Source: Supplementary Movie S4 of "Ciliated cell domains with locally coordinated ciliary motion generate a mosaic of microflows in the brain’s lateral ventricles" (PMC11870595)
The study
The authors study multiciliated ependymal cells lining the lateral ventricles of the adult mouse brain. They compare wild-type mice with mice lacking neuronal nitric oxide synthase (nNOS), using fixed tissue for cell polarity and live explants for cilia motion, fluid flow and beat frequency.

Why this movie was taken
It is one of the wild-type live recordings. Freshly dissected, flattened ventricular walls were stained with a far-red dye to show cilia (red), and fluorescent Alexa 488 beads (green; given as 1 µm in one place and 2 µm in another) were added to the fluid to trace flow. The file has eight unlabelled panels (four across, two down); presumably these are different fields, but the paper does not say, nor does it give each panel's position or orientation. Recordings in the study were wide-field, at x20 or x40, 65–120 frames per second for 3–4 s; the exact rate here is not stated, and no clock or scale bar is visible.

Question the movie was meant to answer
How do cilia move in wild-type ependyma, and in what directions and along what paths do beads travel within and between fields?

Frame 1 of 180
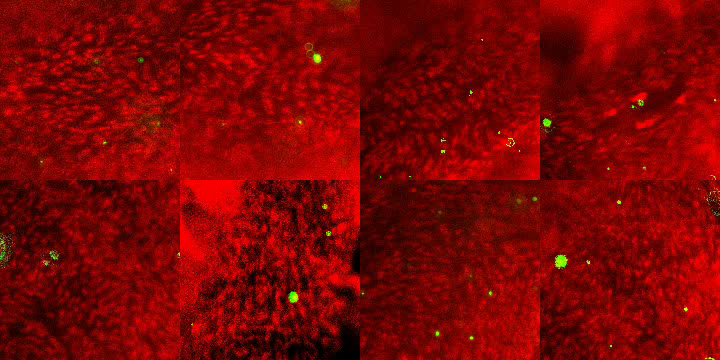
Multiciliated ependymal cells line the wall of the lateral ventricle, each carrying a tuft of motile cilia on its apical surface. Dynein motors bend each cilium in a stronger effective stroke and a recovery stroke. Because basal bodies within a cell, and cells across the tissue, are normally oriented alike, many tufts push cerebrospinal fluid the same way along the wall. These explants have lost the pulsation and bulk flow of the intact brain, so directed bead transport here should come mainly from the cilia. The recording sets the wild-type standard for stroke, bead direction and path, against which loss of nNOS can be judged.

At this instant the ependyma retains a dense ciliary carpet: the far-red dye picks out many short streaks, probably tufts or parts of tufts caught at some point in their stroke. Neighbouring streaks run roughly parallel in several fields, suggesting local alignment, although one still image cannot separate stroke axis from stroke direction or prove beating. Sparse beads lie over the carpet, some sharp and others as rings or broad discs, probably at different heights or clumped, so they may sample different flow layers. Hazy, streak-free areas are probably tissue outside the focal plane rather than unciliated cells.

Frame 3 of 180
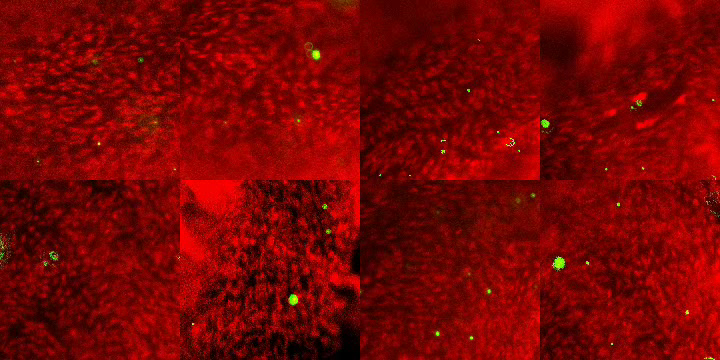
Fluid over the ependyma is already moving, and neighbouring beads largely travel together. In the top-row field at the far end, several beads shift the same way along the wall. In the first field, two small beads near the lower edge also move together while another stays put, and in the second, the large bead and a smaller one drift roughly alike. Shared steps with stationary neighbours argue against whole-explant drift and for local currents, probably driven by coordinated tufts. Beads that stay in place may be stuck to tissue or cilia, or lie in slower fluid.

Direction is not uniform in every field: in the high-contrast lower-row field, the large bead and a smaller one creep in opposite directions. That could reflect curved or recirculating flow, different heights or cilia jostling the beads; two steps cannot decide.

The ciliary streaks change shape slightly, as expected for beating, but probably cover only part of a cycle, so effective-stroke direction remains unreadable.

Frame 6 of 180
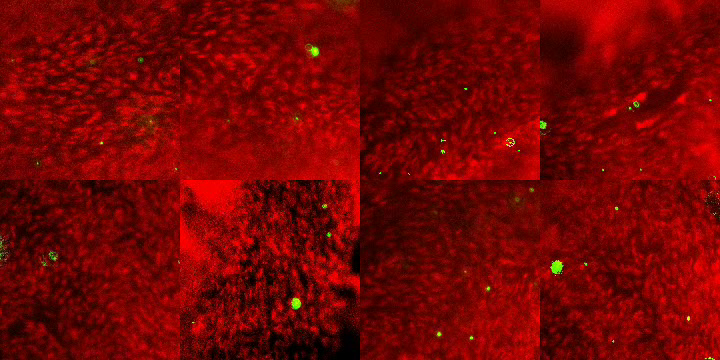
The cilia are carrying fluid along the wall, because most mobile beads continue the way they started. At this scale viscosity dominates, so net drift would need a stronger effective than recovery stroke, averaged over many tufts; these few frames may span only part of a beat, so they cannot yet separate drift from rocking. The top-row far-end field is clearest: well-separated beads all make similar steps the same way, suggesting a shared local current.

Elsewhere the motion is patchier. In the high-contrast field, the small bead that had crept against the large one now moves with it, so the earlier opposition was probably one phase of rocking with the strokes, while another small bead barely moves. In the lower-row far-end field, the large bead and several small ones move similarly, but one small bead goes roughly the opposite way. Differences in height, local tuft orientation or recirculation within the dish could all explain this.

The ciliary streaks flicker, but no full beat cycle can be followed.

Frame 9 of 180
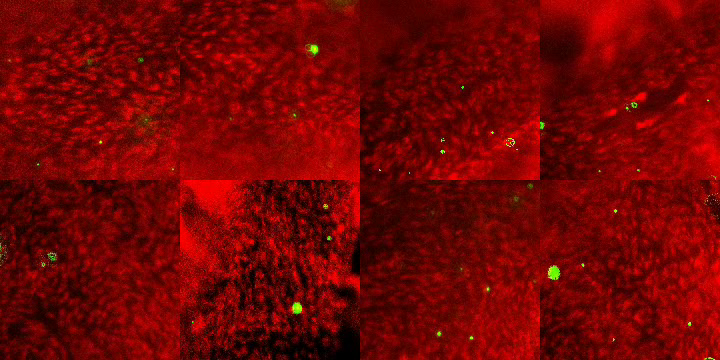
The ciliary carpet is still driving directional currents. In the high-contrast field, the large bead and one small bead advance along nearly parallel paths, but the small one had backed up a few frames earlier, so it is probably close enough to the cilia to be pushed forward and back by individual strokes as it is carried. The large bead has kept its course throughout, so its motion probably averages the strokes of several tufts.

Other beads in the same fields stay put. In the third lower-row field, three sharp beads hardly move while fainter ones drift, and in the third top-row field the large bead stays in place as several small ones pass along the wall. The static beads are probably stuck to tissue or trapped among cilia, although slower fluid layers remain possible; their stillness also confirms that the explant is not sliding.

In the lower-row far-end field, the large bead and a bead across the field share one component of motion but diverge sideways, suggesting curved or spreading local flow. The streaks change from frame to frame, consistent with beating, but stroke direction and frequency remain unresolved.

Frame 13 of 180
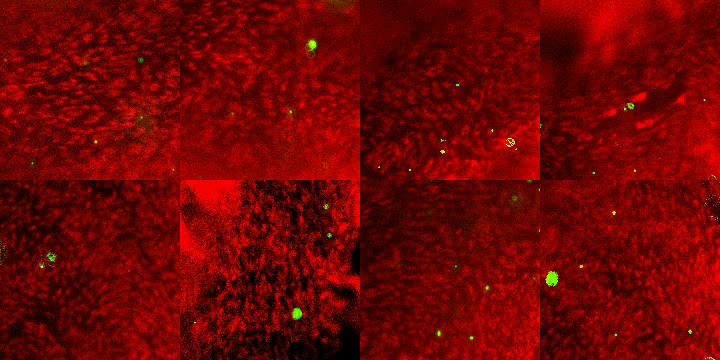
Cilia-driven fluid here carries some beads past others that are held. In the second top-row field the large bead slides past two ring-like, out-of-focus particles that do not move at all. They are probably stuck to the tissue or caught at another height, so the large bead is free in the flow while its close neighbours are not.

In the high-contrast field the large bead keeps its course, while the small bead nearer mid-edge moves forward with it and then slips back. A step forward followed by a step back fits a bead rocked by the strokes of nearby cilia better than a lasting countercurrent. In the lower-row far-end field, the large bead and one small bead advance together while another small bead moves nearly opposite. Recirculation, different heights or locally different tuft orientation could explain this.

The far-end top-row field remains coherent, its beads still sharing one direction. Ciliary streaks keep flickering without a readable stroke.

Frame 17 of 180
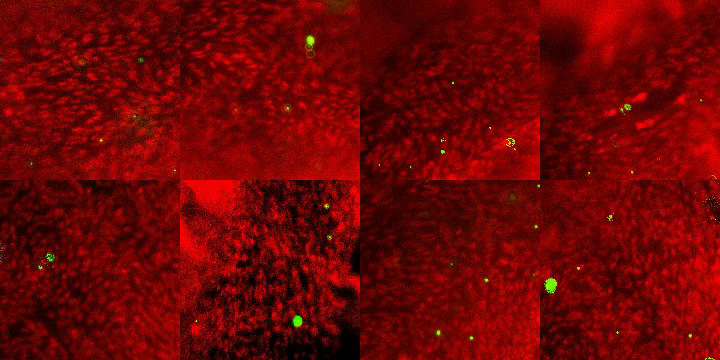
Ciliary currents over the ependyma remain steady, but some beads rock along the wall as they are carried. In the first top-row field, one small bead slides back while a neighbour advances and another bead stays still; the retreating bead had been moving forward just before, so a local push and pull from the cilia beneath it is more likely than a separate return stream. In the second top-row field, the large bead and two distant small beads advance mainly the same way, and the far-end field remains coherent.

In the high-contrast field the large bead keeps its course. The small mid-edge bead again shifts the same way and then stalls, continuing its back-and-forth. A different small bead, across the field, creeps slightly against the large one. In the third lower-row field, one sharp bead that had been stationary now travels a short way while two remain still; it was probably only briefly held or in slow fluid.

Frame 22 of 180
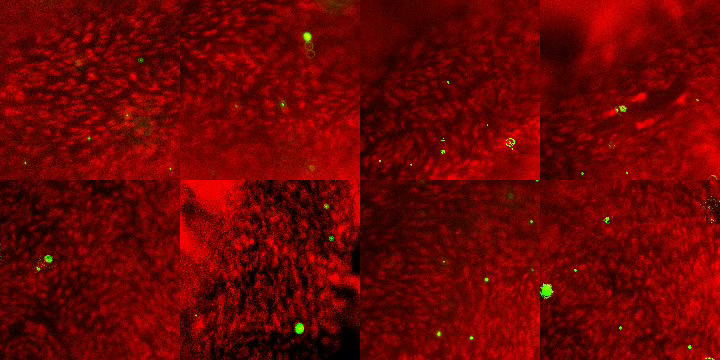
The tufts keep moving fluid one way within a field, at clearly different speeds. In the first top-row field, four small beads now advance the same way, including the one that had slid back, and the fastest covers about four times the distance of the slowest, while a fifth stays put. The speed differences probably reflect height above the cilia, local beating and the phase of the stroke, since the fastest bead is the one that had been rocking. In the second field, the large bead pulls ahead of the two fixed ring-like particles. The far-end field remains coherent.

Opposing motion persists in the lower row. In the high-contrast field, the large bead and the small bead across from it move in opposite directions for several frames, though this may still be part of a single beat. In the far-end field, the large bead and two small ones share a diagonal course, another moves faster at an angle, and one goes nearly opposite. Curved or return flow, height differences or varied tuft orientation remain possible.

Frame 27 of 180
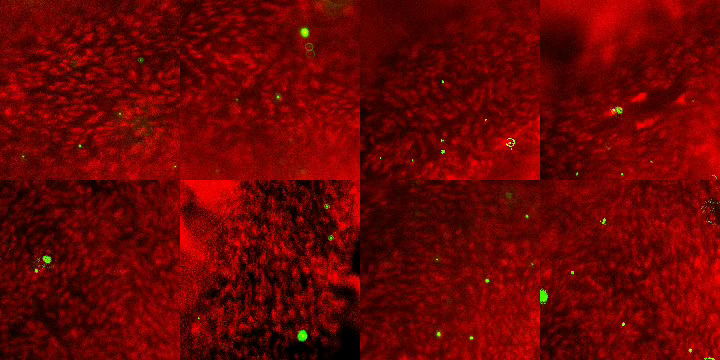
Wild-type tufts keep transporting fluid, and some beads show the rhythm of the strokes on top of that transport. In the first top-row field, two interior beads are carried one way while a bead near the corner swings outward; that bead has swung out and back about every eleven frames since the start with little net progress, so it is probably in contact with cilia or just above them rather than in a counter-stream. In the second field, the large bead and two small ones move broadly together, but a defocused bead takes a different course, probably in another fluid layer. The top-row far-end field remains the clearest common current, with the beads taking similar steps.

In the high-contrast field, the small bead across from the large one slips back toward the large bead's direction without losing all the ground it had gained against it, again a rocking motion. In the lower-row far-end field, the large bead and two small ones still share a diagonal course while another runs nearly opposite. Height, tuft orientation or return flow remain unresolved, as does stroke direction.

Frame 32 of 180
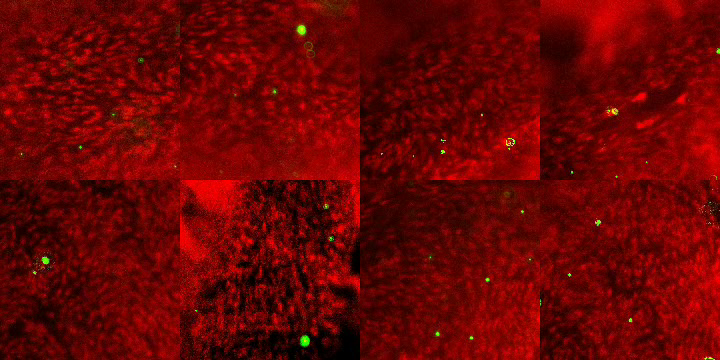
Ciliary currents over this ependyma remain sustained but layered. In the top-row far-end field the common current continues: the bead cluster and several small beads shift the same way, and a new bead enters from the upstream side. In the second field, the large bead and two sharp small ones advance together, while two defocused beads drift on different courses, one partly against them. Since defocus marks a different height, some directional differences probably reflect layers of forward and return flow rather than misaligned tufts.

In the high-contrast field the small bead across from the large one again moves against it, and each swing leaves it further along, so a slow net counter-drift underlies its rocking. The lower-row far-end field also keeps opposing paths: two small beads advance together as another goes nearly opposite. In the third lower-row field, three beads drift together past three stationary ones, probably stuck.

The ciliary flicker has by now repeated itself, about every 9–10 frames in the first and far-end lower-row fields and every 11–13 elsewhere, less clearly in the upper row. This is probably the beat rhythm, and the rocking beads share it; stroke direction is still unreadable.

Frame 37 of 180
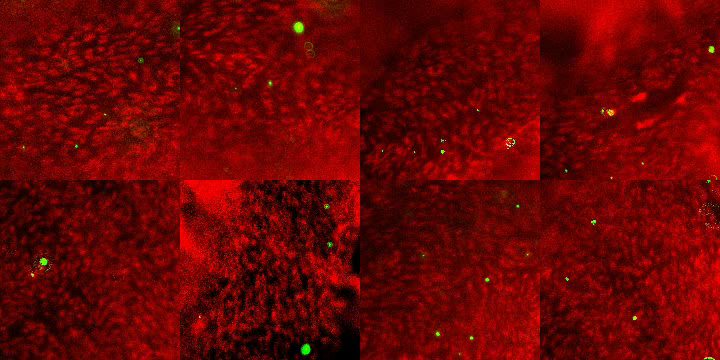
The tufts keep driving local transport, and in the high-contrast field several beads happen to swing together. Two small beads on opposite sides of that field move the same way as the large bead while a third stays still. For the far-side bead this is another back-swing, of the same size and timing as its earlier ones, so it still keeps part of its net progress against the large bead; it probably lies among or just above beating cilia, where each stroke displaces it.

Counter-motion persists elsewhere. In the first top-row field, two interior beads move one way as the corner bead, still swinging, leaves over the nearby edge, and in the lower-row far-end field one small bead still runs against two others. The top-row far-end field stays coherent, with its cluster and small beads sharing one direction. In the third lower-row field, drifting beads again pass three that stay fixed. The ciliary streaks flicker without revealing stroke direction.

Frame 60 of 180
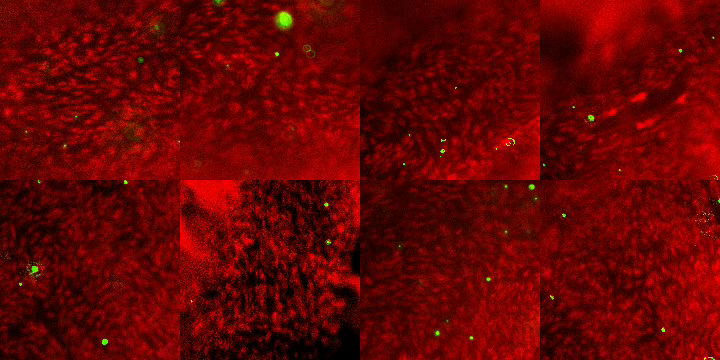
The tufts keep driving steady currents, but over this longer interval several bead paths visibly curve or oppose one another. In the lower-row far-end field the bead that had run against the others now bends over an arch and heads back down the field, while beads on two other sides travel in successively turned directions. This shows turning flow more directly than opposing steps did, though layers at different heights remain possible. In the first lower-row field, a newly arriving bead moves nearly opposite to the large bead.

In the high-contrast field, the large bead leaves while the small bead across from it makes net progress the other way, with back-swings on the way. Over several beats the swings average out and a slow countercurrent remains.

The third lower-row field has a shared drift, with a larger arriving bead joining it past three still fixed. The top-row far-end field also stays coherent, but its "cluster" separates as one bead outruns the other, showing loose neighbours in fluid of unequal speed. Stroke direction remains unreadable.

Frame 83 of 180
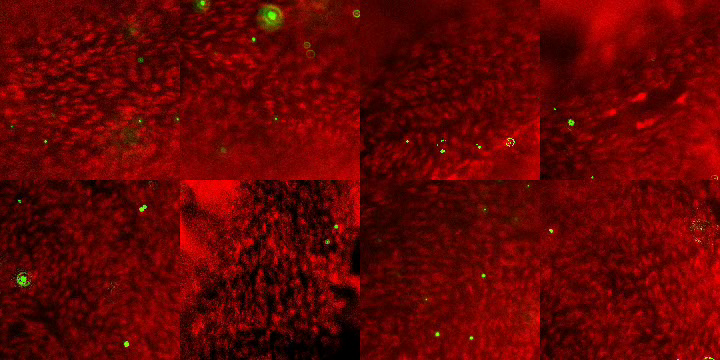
Over this interval the tufts keep transport steady, and a held bead breaks free. In the high-contrast field, a bead that had only trembled in place since the start begins to travel down the field at about frame 60, the way the large bead went, while the far-side bead keeps climbing the other way. It was probably caught by cilia or tissue and then released into the current.

In the first lower-row field, beads on one side, including the large one, move outward one way, while an arriving pair on the other side moves outward the opposite way. The lone bead, which came up from the lower edge, arches over and turns outward with the pair. The lower-row far-end field shows similar spreading, and its arching bead leaves down the field, so turning and spreading go together there. Varied tuft orientation or a bend in the flow could produce this.

In the second top-row field, a blurred bead steadily opposes the sharp ones, the large bead broadens into rings as it leaves the focal plane, and one of the two fixed ring-like particles sharpens and starts to move; flow is probably layered, with some vertical movement.

The first and far-end top-row fields carry their mobile beads one way. In the third lower-row field two beads stay fixed, and the third, held for some forty frames, starts to creep. Stroke direction remains unreadable.

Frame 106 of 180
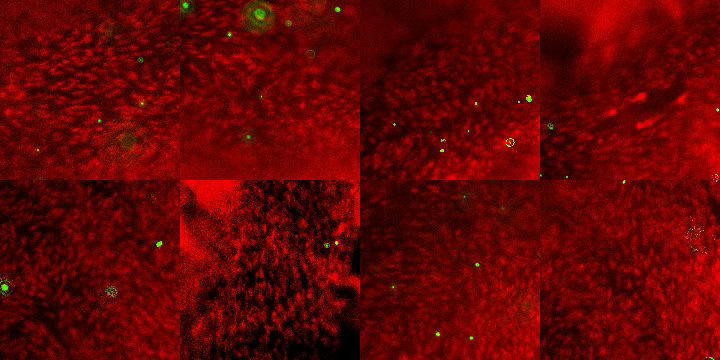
The fluid over these tufts divides along the wall, and some beads also change height. In the first lower-row field, beads on opposite sides still move outward. Between them, a defocused bead gains a clearer ring image but hardly shifts sideways. Its stillness fits a point where the current parts: fluid there goes neither way. Its sharpening shows a change of height, by sinking or slow downward flow.

In the second top-row field, the formerly fixed ring-like particle leaves its companion and joins the sharp beads' course. The blurred bead opposing them keeps its pace until the last ten or so frames, then slows as it sharpens. It may be nearing a shear layer between opposite currents, or entering slower fluid in the same plane.

In the high-contrast field, the released bead advances with brief backward steps and reaches another that scarcely moves, probably held by cilia. The far-side bead is glimpsed only faintly as it climbs and bends inward across the field, so its counter-course is turning.

The first and far-end top-row fields stay coherent. In the third, close neighbours separate as a cluster arrives, all passing fixed particles. Stroke direction remains unreadable.

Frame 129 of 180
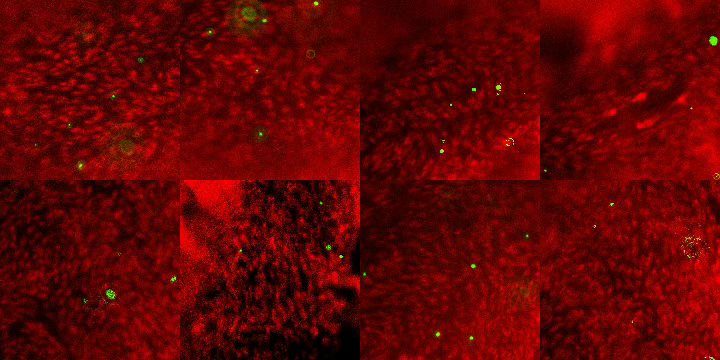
The tufts keep up transport, but neighbouring currents bend and oppose one another. In the first top-row field, a newly arriving bead advances steadily against two interior beads, so "coherent" in my last note no longer holds there. In the second, sharp beads near the large one move one way, a haloed bead goes the opposite way, and one between them moves across; this could be a turning current, though height differences also fit.

In the high-contrast field, a bead on the far side crosses inward, then bends toward the course of a new arrival on the near side. No opposition is visible there now, while one bead of the neighbouring pair is still only jostled, probably held by cilia.

The central bead of the first lower-row field sharpens almost in place, supporting vertical movement, by sinking or downward flow. The top-row far-end field stays coherent as a large bead enters. Stroke direction remains unreadable.

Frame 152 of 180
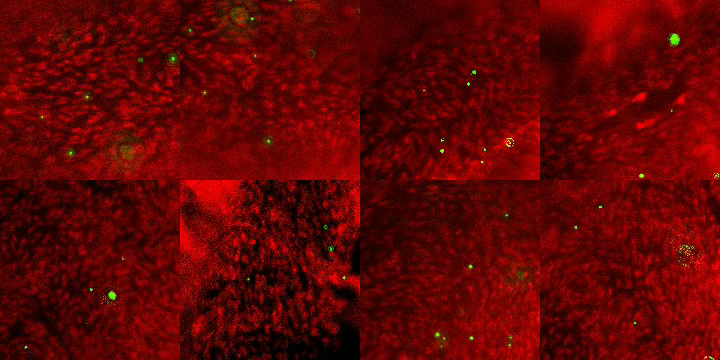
The tufts keep fluid moving steadily, and several neighbouring currents now look connected by bends. In the first top-row field, the bead that had been advancing against the stream rounds a smooth hairpin and then runs back with the common drift at a similar pace. Its counter-course was therefore one arm of a turning path that feeds into the main stream, rather than a brief push by cilia.

In the second top-row field, an arriving bead moves inward and then swings across the field, where another bead already moves the same way; beyond them, the large bead's group drifts back toward the side the newcomer entered. This supports a turning current, though the haloed bead still follows its own course, probably at another height.

In the high-contrast field, beads on both sides advance alike while one is only jostled; another advances, fades and returns as a ring, so it probably changes height. In the first lower-row field, beads leave on opposite sides while the large central one sharpens almost in place; two small beads begin to approach it from the other two sides, as expected if the current comes in along one axis and leaves along the other.

The top-row far-end field stays coherent. Stroke direction remains unreadable.

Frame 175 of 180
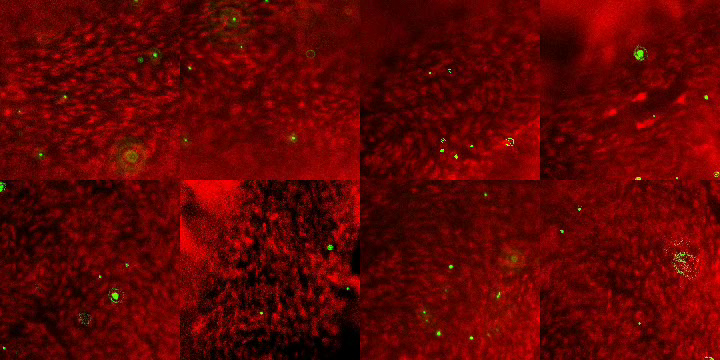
The tufts keep fluid moving to the end, and the turning current in the second top-row field gains support: the bead on one side curves as it advances, a newcomer follows behind, and beads across the field travel back the opposite way. The first, third and far-end top-row fields each carry their mobile beads broadly one way. In the third, a close pair drifts apart past fixed particles, showing unequal speeds.

In the high-contrast field, the ring-like bead reaches its held neighbour, and the two become one brighter spot, about half again as bright as the held bead alone. It has probably lodged beside or above it, while beads on both sides keep a shared course.

In the first lower-row field, the large central bead gains a halo almost in place, consistent with passing through focus. The two small beads beside it draw toward each other while others leave outward on either side. The flow therefore converges along one axis as it spreads along the other, like two currents meeting and parting, and little fluid from above is needed to explain the spreading. The lower-row far-end field keeps opposing motion, one path much slower.

In most fields the ciliary streaks lie roughly along the local bead paths, so the tufts' axis and the flow probably match. Which way along that axis the effective stroke points remains unreadable.

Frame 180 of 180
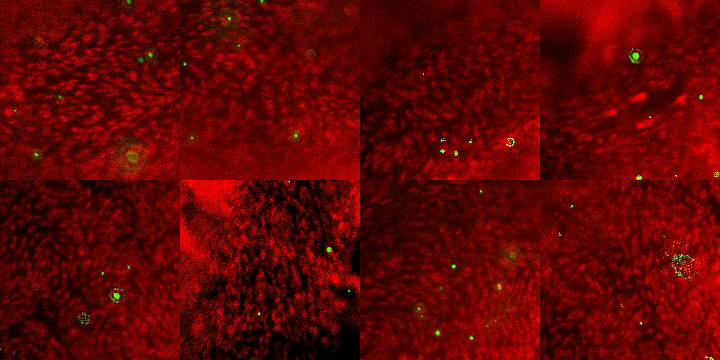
The tufts are still moving the fluid as the recording ends, with local transport that is directed but not uniform. In the first top-row field four mobile beads take almost equal steps the same way past a stationary bead, and the main free beads of the far-end field do likewise, though those along its lower edge barely move. In the second field, beads on opposite sides keep running in opposite directions, consistent with a turning current.

In the first lower-row field, the two converging small beads now share an outward component with the large bead, while an edge bead leaves the opposite way, again as expected where a current parts. In the third lower-row field most beads drift the same general way on gently fanning courses past two that stay fixed, probably stuck.

This wild-type sample thus combines common currents with turning and parting ones, and individual beads follow smooth paths once the rocking at the beat rhythm is averaged out. Tuft orientation, height and recirculation within the dish could all shape the turns. Stroke direction was never readable, so the movie alone cannot separate them.

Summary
Each multiciliated ependymal cell bears a tuft of motile cilia. Where neighbouring tufts beat in the same direction, their unequal strokes carry fluid along the wall. In the movie the ciliary streaks flicker rhythmically, about every 9–10 frames in two lower-row fields (first and far-end) and 11–14 in the others, less regularly in some upper-row fields. Some beads rock with a similar rhythm as they are carried. I infer that the cilia drive the flow; no recording without beating is available here to prove it.

Once the rocking is averaged out, most free beads follow smooth, gently curved paths past stationary ones, so the explant itself was not sliding. The top-row far-end field kept one current throughout, except for held or slow beads at its lower edge. The third lower-row field and, less strictly, the first and third top-row fields were also mainly one-way. Flow turned in the second top-row field, where beads move in along one side, cross and return. Arching paths also appeared in the lower-row far-end field (frames 1–83) and the high-contrast field (60–175), and a bead in the first top-row field rounded a hairpin into the main stream (106–175). Held beads came loose at about frame 60 (high-contrast field) and between 76 and 83 (second top-row field). If no frames were dropped, 180 frames last about 1.5–2.8 s at the study's stated rates.

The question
Largely answered for bead paths, partly for cilia. Within a field wild-type beads usually travel smoothly and neighbours share a course (top-row far-end field, frames 1–180; third lower-row field throughout). In other fields the path bends or parts: outward to both sides in the first lower-row field (60–180), around a turn in the second top-row field (1–180). Several apparent counter-currents among small beads in the first 37 frames were half-swings of rocking rather than streams. Beads fixed at the wall occur in several fields.

The flicker gives a rhythm, which would be roughly 5–13 beats per second at 65–120 frames per second. Ependyma of the mouse third ventricle beat at about 22 per second at room temperature in another study (PMC9178357), so the true rate of this file needs to be known before the value is trusted. In six fields the streaks lie along the local bead paths better than chance, weakly so in a seventh and not detectably in the high-contrast field. That links the tufts' axis to flow, but not the direction of the effective stroke. Unknown panel orientation prevents comparing direction between fields, and this wild-type movie says nothing about nNOS.

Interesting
First, currents meet and part in the first lower-row field. Beads leave on opposite sides while others approach from the other two, and a large bead at the centre hardly moves (frames 60–180). Inflow along one axis largely balances outflow along the other, so tufts of different orientation could produce it without fluid descending from above. Confidence is moderate, from few beads. Straight and bent flows and whirls are known in third-ventricle explants, where they are attributed to tuft orientation (PMC7017332). Basal-body staining of the same field would test this.

Second, transport is probably layered. In the second top-row field a blurred bead opposed the sharp ones, and slowed as it sharpened (95–130), but later sped up while in focus (155–165), so height alone does not explain its speed. Confidence is moderate for layering, low for its cause. Tracking beads in three dimensions at different chamber depths, with cilia active or arrested, would help.

Third, the carpet may catch and release particles. A bead trembled in place for about sixty frames before leaving (high-contrast field), and a later bead seemed to lodge on another held one (167–180). Holding and release are clear; capture by cilia rather than tissue is a guess. High-magnification imaging with differently coated beads could test it.

